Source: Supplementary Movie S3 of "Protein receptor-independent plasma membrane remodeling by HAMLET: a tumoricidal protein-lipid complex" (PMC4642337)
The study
HAMLET is made of partially unfolded human alpha-lactalbumin and several oleic acid molecules, and it kills tumour cells. The authors add HAMLET, or its components separately, to cell-free giant unilamellar vesicles (GUVs) and to cells, and film the membranes.

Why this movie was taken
It is one of the component controls on GUVs, without the complete HAMLET complex. From the movie order the additive is most likely oleic acid (175 µM); the paper cites Movies S3 and S4 together for oleic acid and sodium oleate, so it could be sodium oleate. The vesicles are synthetic, most likely the single phospholipid POPC, with no protein or cytosol, filled with 300 mM sucrose. Red is most likely the lipid dye Rho-DOPE, which marks the membrane. Spinning disk confocal fluorescence, one panel. The printed clock runs from 00:00:26 to 00:01:50, read here as h:min:s; whether zero is the moment of addition is not stated. The length of the scale bar is not given for this movie.

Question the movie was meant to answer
Does this component on its own change the shape of the vesicle membrane, and if so, how and where?

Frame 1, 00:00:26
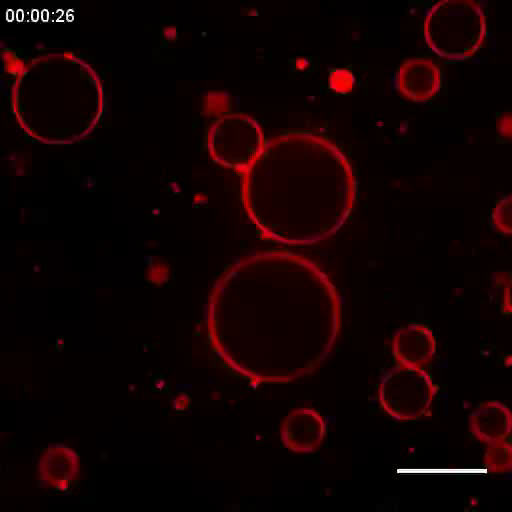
These giant vesicles are single-lipid sacs, most likely POPC enclosing sucrose, with no protein or cytoskeleton, so the bilayer's own mechanics and the balance of water and solute across it set their shape. A bilayer bends easily but barely stretches: with no area to spare for its volume it is pulled into a sphere, whereas excess area, or more area in one leaflet than the other, lets it undulate, bud or form tubes. The experiment probes that balance. Oleic acid, the likely additive, is a single-chain amphiphile that should insert into the outer leaflet; its protonated form is known to flip across quickly, while ionised oleate crosses far more slowly, so the two could bend the membrane differently.

At present the larger vesicles are close to spherical, their Rho-DOPE outlines smooth and their lumens mostly dark, which suggests taut membranes without visible internal tubes. Several vesicles touch neighbours, and small lipid-rich bodies sit on some surfaces, including the lower flanks of the two largest; these may be leftovers from vesicle formation or early responses. The filled discs are probably vesicles cut near their poles or lipid aggregates. Because time zero is undefined, this may not be an untreated baseline.

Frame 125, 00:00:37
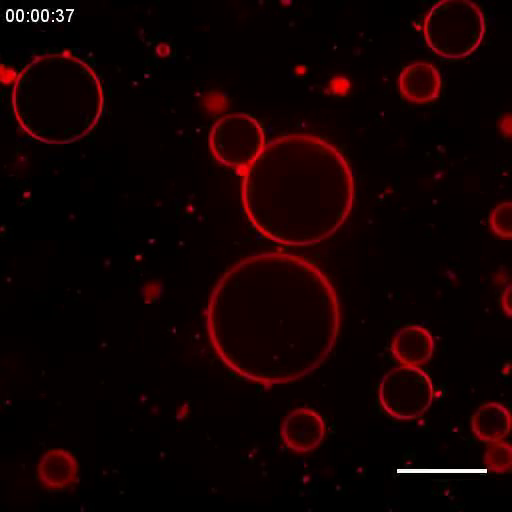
The giant vesicles hold their shape over these 11 seconds. The two largest keep nearly the same diameter, to within 1%, with smooth, round Rho-DOPE outlines, and the touching neighbours stay paired without fusing. If the additive has already reached the bilayer, it has not yet produced enough spare area or leaflet imbalance to make visible undulations or tubes.

What moves are the small lipid bodies. The one on the lowest vesicle's underside shifts along the rim. The one on the upper large vesicle's flank fades at about 0:32 while a spot brightens in the gap between the two; for a moment both are visible, so they are separate bodies passing through the section, not one sliding round. Such turnover fits loosely attached lipid or buds on a fluid membrane better than a fixed deformation. Free particles drift through the medium; they look more numerous, but coarser compression earlier probably hid dim ones. A few faint points now lie within the lowest vesicle's outline, too weak to call inward buds. One small filled body now resolves as a ring, supporting the idea that some discs are vesicles cut near a pole.

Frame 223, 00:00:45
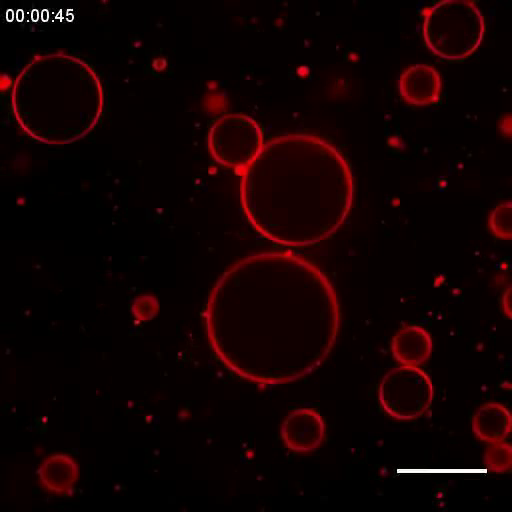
The giant vesicles remain taut spheres for another 8 seconds. The larger ones keep their diameters and smooth Rho-DOPE outlines, with no sustained undulation or tube. Either little additive has inserted so far, or the added area is too small to slacken membranes whose enclosed volume holds them round.

The activity is again in the small lipid bodies. The spot between the two largest vesicles slides a short way along the lower one's upper rim, and a small vesicle near the top gains a bright spot on its rim. Docking of a drifting particle, an existing surface body moving into the optical section, or a new outward bud could each explain this, and no stalk is visible to favour budding.

A filled body beside the lowest vesicle gradually resolves into a ring, again indicating a vesicle moving through focus. A bright disc above fades over several seconds, probably by leaving focus, though dissolution is not excluded. The faint points inside the lowest vesicle are gone, which weakens the case for persistent inward buds.

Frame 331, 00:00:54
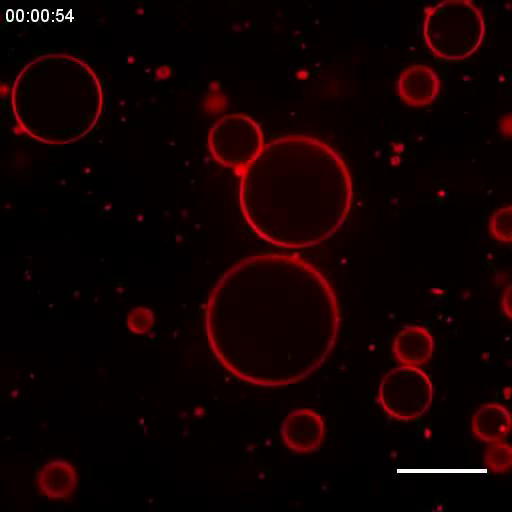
The giant vesicles are still taut spheres. The large ones keep essentially the same diameters and smooth Rho-DOPE outlines while drifting slightly, and touching neighbours neither fuse nor flatten against each other, so no net slackening is visible at this resolution.

The upper-right vesicle shows the first distinct structure inside a lumen: a short bright streak near its lower left rim, sharp from about 0:46 to 0:48, then a faint smudge. This lumen looked empty until about 0:44, so the streak is either lipid that moved into the section or a short inward tube; no link to the rim is visible.

The small surface bodies keep turning over. The spot gained by the small vesicle near the top comes off its rim and drifts away as a free particle, which favours a loosely docked particle, although a pinched-off bud is not excluded. The bodies on the largest vesicle's underside and on the far-left vesicle's top also leave the section, while the spot on the largest vesicle's upper rim creeps further along. The body on the far-left vesicle's lower flank, faintly present since about 0:37, brightens in place over some 3 seconds and stays, which suits movement into the section.

A bright point now lies inside the outline of a small vesicle at the lower right; it could be a lumenal body or one on the membrane above or below.

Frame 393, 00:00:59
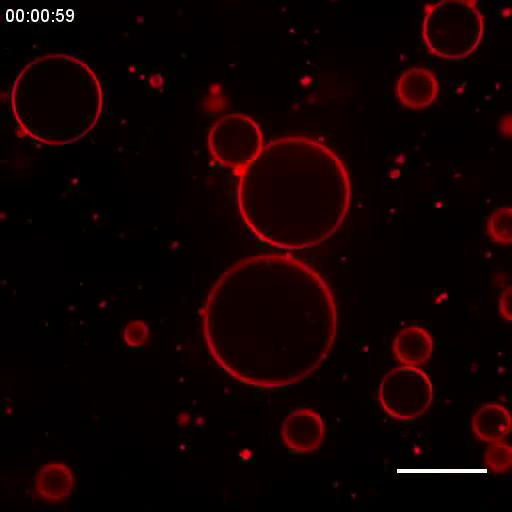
The giant vesicles stay taut over these 5 seconds. The large ones keep their diameters and smooth, round Rho-DOPE outlines, and touching neighbours stay paired, so there is still no visible sign of excess membrane area.

A faint body on the lowest vesicle's left flank brightens within about a second, then stays at the rim and shifts slightly down. Without a visible stalk or growth, a particle settling on the surface or moving into focus is likelier than a bud. The spot on that vesicle's upper rim creeps on, while the brighter body wedged between the small vesicle and its large neighbour stays put, probably held at their contact.

Many free particles, and the small vesicle to the left, drift in roughly the same direction while the large vesicles barely move. Slow bulk flow past vesicles resting on the chamber floor would explain this, and would also bring particles to their surfaces. The point inside the lower-right vesicle's outline persists, so it probably belongs to that vesicle, either inside or on its membrane.

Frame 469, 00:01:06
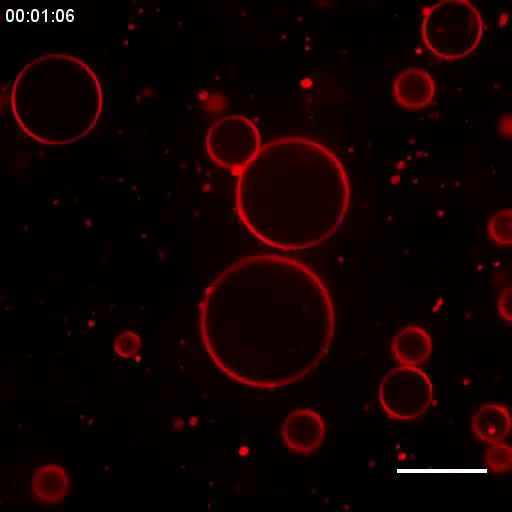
The giant vesicles are still taut spheres after 7 seconds. The large ones keep smooth Rho-DOPE outlines and essentially the same diameters while drifting slightly, so whatever additive has inserted has not visibly slackened their membranes.

The small lipid bodies keep exchanging. A second spot appears on the lowest vesicle's upper left flank within about a second or two and stays at the rim, above the one already there, while the spot on its top disappears. The far-left vesicle also loses its lower-flank body, so my earlier remark that it stays held only briefly. A particle appears beside the small drifting vesicle and shifts round to its lower edge as both move together, suggesting loose attachment or shared flow. At the very end a small bump rises on the upper large vesicle's left flank, too short to tell a docked particle from the base of a tube.

The upper-right vesicle's lumen again holds a small bright body, away from the rim, so the lipid seen there earlier was not a passing flicker. The point inside the lower-right vesicle's outline shifts from near the rim toward the middle while the vesicle stays put, so it is mobile, either in the lumen or on the membrane above or below.

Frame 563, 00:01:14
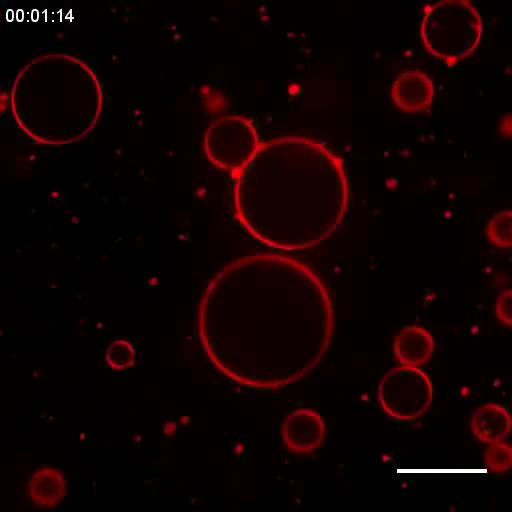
The giant vesicles stay taut spheres over these 8 seconds: the large ones keep essentially the same diameters and smooth Rho-DOPE outlines between the attached structures, so the additive has not visibly freed enough area for undulations.

Thin local structures now appear on both faces of the bilayer. The bump on the upper large vesicle's left flank becomes a pointed projection that stays rooted at about the same place and reaches outward by a little under a tenth of the vesicle's diameter; a short outward tubule or an elongated particle held by one end would both fit. On the upper-right vesicle, a bright body sits against the inner side of the right rim from about 1:07 and slides down it, ending as a short spur into the lumen, a possible inward tube.

Surface bodies also keep turning over. The upper large vesicle gains a spot on its upper right flank within about two seconds, which is conspicuous at the end, and the upper-right vesicle gains a bright body on its lower rim for the last four seconds. Both may be docked or moving into the section. Both spots on the lowest vesicle's left flank fade or vanish.

The small drifting vesicle sharpens into a ring and carries its attached spot along, strengthening the case for attachment. The bright point within the lower-right vesicle gives way to fainter ones, probably by leaving focus.

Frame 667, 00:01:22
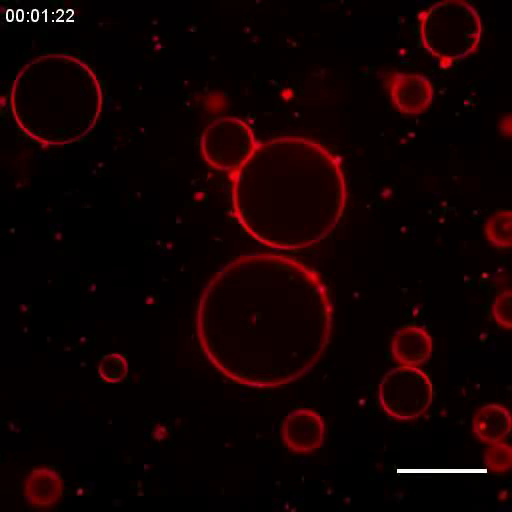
The giant vesicles remain taut spheres over these 8 seconds. The large ones keep essentially the same diameters and round Rho-DOPE outlines, so any additive insertion has still not visibly slackened the bilayer.

The thin structures persist. The projection on the upper large vesicle's left flank stays rooted at about the same place while its visible length and direction change, as expected of a flexible tubule or an elongated particle held by one end. The upper-right vesicle's inner spur now points from its right rim into the lumen, clearly joined to the membrane, and its base keeps sliding down the rim. That connection makes an inward tube likelier than free lumenal lipid, although a strand stuck to the inner leaflet would look the same.

The lowest vesicle again collects lipid bodies. One appears on its right rim, and the rim on its upper right flank brightens and thickens in place over about 5 seconds, leaving a short row by the end. Docking, movement into the section or small buds are all possible. A point appears within its outline at about 1:16 and lasts to the end of the interval, either in the lumen or on the membrane above or below.

The upper large vesicle's flank spot and the upper-right vesicle's lower-rim body both last throughout, so some attachments are stable. The bright point within the lower-right vesicle returns, supporting movement through focus rather than loss.

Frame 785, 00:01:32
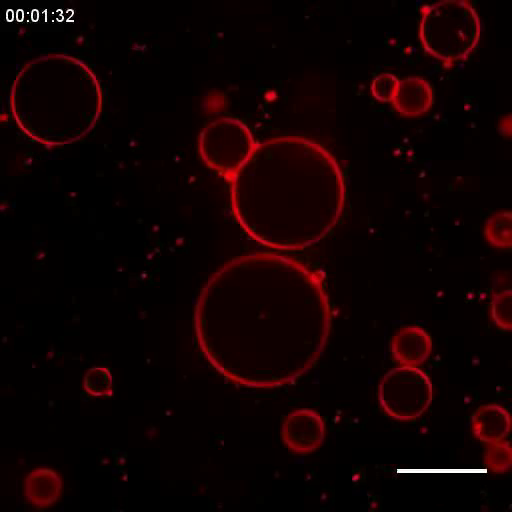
The large vesicles stay taut: their diameters and round Rho-DOPE outlines hold for another 10 seconds, so there is still no global slackening. Local structures become more suggestive. The projection on the upper large vesicle's left flank stays rooted until about 1:30 while its tip swings, then leaves the section after some 24 seconds. A fixed base with a mobile tip fits a short outward tubule, though an elongated particle stuck by one end would look similar. On the lowest vesicle, the row of spots gives way to a protruding, partly ring-like body that rises from the brightened patch of rim. It is probably a small attached vesicle or bud, with no neck resolved. The point within that vesicle's outline is still there, fainter.

The upper-right vesicle's inner spur lengthens into a line rooted in the rim, its base now lower on the right side, and at about 1:30 it lies apart from the rim within the lumen. An inward tube tilting out of section or detaching would fit, as would a lipid strand that had been stuck to the inner leaflet.

A blurred body beside the vesicle below sharpens into a ring while its neighbour keeps its size, favouring movement into focus over budding. The upper large vesicle's right-flank spot fades away, so that attachment was not as stable as I suggested.

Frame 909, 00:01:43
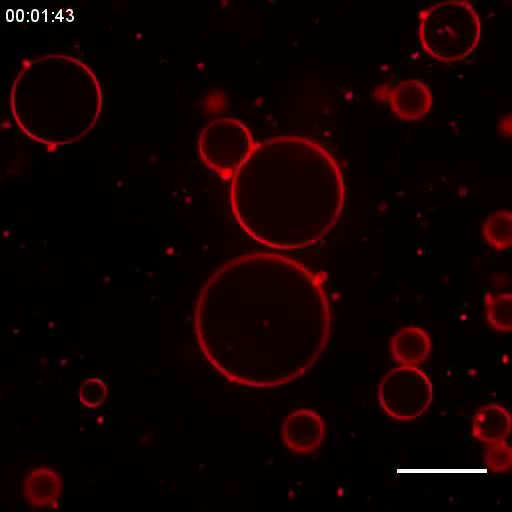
The large vesicles keep their diameters and round Rho-DOPE outlines over these 11 seconds, so there is still no global slackening. The clearest candidate for deformation is inside the upper-right vesicle, where the lumenal feature tumbles between a compact spot and a short line and ends as threads near the centre, apparently more than one. Thread-like shape favours thin membrane tubes over compact particles. No connection to the rim is visible now, but the feature was rooted there until about 1:30, which makes an inward tube or a detached one plausible. Inward tubes would need spare membrane and inward curvature; outer-leaflet insertion alone should favour outward bending, so lipid trapped during formation and adhering to the inner leaflet also remains possible.

The lowest vesicle's protruding body persists, still without a resolved neck, and the point within its outline comes and goes near the centre, as a body moving through focus would. The far-left vesicle gains an upper-left spot, and its lower one becomes more prominent. The small drifting vesicle separates from the spot below it, so that attachment was loose or only shared flow.

Below the upper-right vesicle, the smaller partner in a touching pair blurs from a ring into a disc and then a faint haze while its neighbour keeps its size, which fits movement out of focus rather than fusion.

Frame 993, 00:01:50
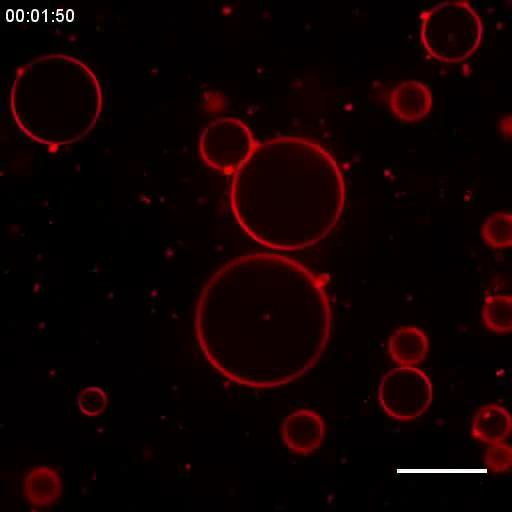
The bilayers of the large vesicles remain taut to the end, with round Rho-DOPE outlines and steady diameters for another 7 seconds. The upper-right vesicle's lumenal threads shorten to one streak, then a compact spot and finally a faint point. This fits a flexible thread turning end-on or leaving the section better than progressive inward tubulation, though retraction is possible and no attachment to the rim is visible.

The lowest vesicle keeps its protruding body, making it the steadiest candidate for a local outward deformation, but a docked small vesicle would look the same. A point is still visible near the middle of its outline. Particles linger just outside the right flanks of both largest vesicles while others drift past, perhaps held by unresolved tethers or by contact outside the section. The far-left vesicle's upper spot slides along its rim, as expected on a fluid membrane.

Across the 84 seconds filmed, the additive causes no visible global remodelling. The outlines of the two largest vesicles widen by 2 to 3% while the far-left one is unchanged and several smaller ones narrow; this dependence on size suggests a shifting optical section rather than area or volume gained by the membranes. Any effect is small and local, and cannot be attributed to the additive without an untreated baseline.

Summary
These vesicles are sacs of fluid lipid bilayer, most likely POPC around sucrose, with no protein to shape them. A full lumen holds the bilayer round; bending it into undulations, buds or tubes needs spare area or unequal leaflets, which an inserted fatty acid could supply. From 0:26 to 1:50 the large vesicles stay round, with smooth Rho-DOPE outlines, and touching neighbours do not visibly fuse. The two largest outlines widen by only 2 to 3%, while the far-left one is unchanged and smaller ones narrow, which suggests a shifting optical section rather than membrane growth. No vesicle visibly collapses or bursts, although without a lumenal dye, leakage is untested.

Smaller lipid structures are more active. Particles drift by in a slow flow, and spots appear, slide and vanish on the rims; one leaves a rim as a free particle, as expected for docking. The upper-right vesicle's lumen looks empty until about 0:44, holds a streak at 0:46, carries a spur joined to its right rim from about 1:07 to 1:30, and then free-looking threads that fade by 1:50. The upper large vesicle bears a swinging projection on its left flank from about 1:06 to 1:30. The lowest vesicle gathers a row of spots at 1:22, carries a protruding body from then to the end, and shows a point within its outline, intermittently, from 1:16 on.

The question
The movie answers partly. During the filmed interval the component does not visibly change overall membrane shape: comparing 0:26, 0:54, 1:06, 1:32 and 1:50, the large vesicles remain taut spheres. By contrast, in Movie S1A of the same paper a vesicle shrinks within seconds and is surrounded by shed lipid, so a collapse like that would have been seen. In earlier work oleic acid alone caused no detectable change in giant vesicle shape (PMC2826418), whereas oleate micelles added to POPC vesicles have been found to cause growth and division (PMC9224789).

Any effect here is local, with three candidates: the inside of the upper-right vesicle, where the spur and threads may be inward tubes; the left flank of the upper large vesicle, where the projection may be an outward tubule; and the upper right flank of the lowest vesicle, where the body may be a bud. None shows a resolved neck that would separate deformation from trapped or docked lipid. The unknown addition time, uncertain additive and lack of an untreated baseline prevent attributing them to the component. Later effects are possible: in Movie S4, the companion control, several vesicles fill with lumenal lipid and some elongate, mostly after about 3 to 5 minutes on its clock.

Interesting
First, lipid bodies lodge where the small upper vesicle touches its large neighbour: one is present throughout, and another brightens at the opposite edge of the contact from about 1:10. The wedge may trap particles by adhesion to both membranes, yet from about 1:37 the first body lies against the small vesicle with a gap to the large one. Confidence is moderate for retention, low for the mechanism. Differently labelled particles and vesicles, imaged in z-stacks, would test it.

Second, the upper-right vesicle's spur slides about 70 degrees round the rim before parting from it. A tube can do this, since its base is free to move in a fluid bilayer, but so can a trapped strand stuck to the inner leaflet. Inward tubes would be unexpected for amphiphile entering only the outer leaflet, and might imply flipping or a volume change; deflated vesicles with asymmetric leaflets do form inward nanotubes while staying spherical (PMC6081385). Confidence is low. Filming one vesicle in 3D before and after addition, with a soluble outside dye to fill open inward tubes, would help.

Third, two outward structures stay put while other spots slide or leave: the projection, for about 24 seconds, and the lowest vesicle's body, which rises from a brightened patch of rim and then stays for 18 seconds or more. Each may be membrane drawn from the parent or an adhered object; confidence is low. FRAP of their Rho-DOPE would show whether they share membrane with the parent.

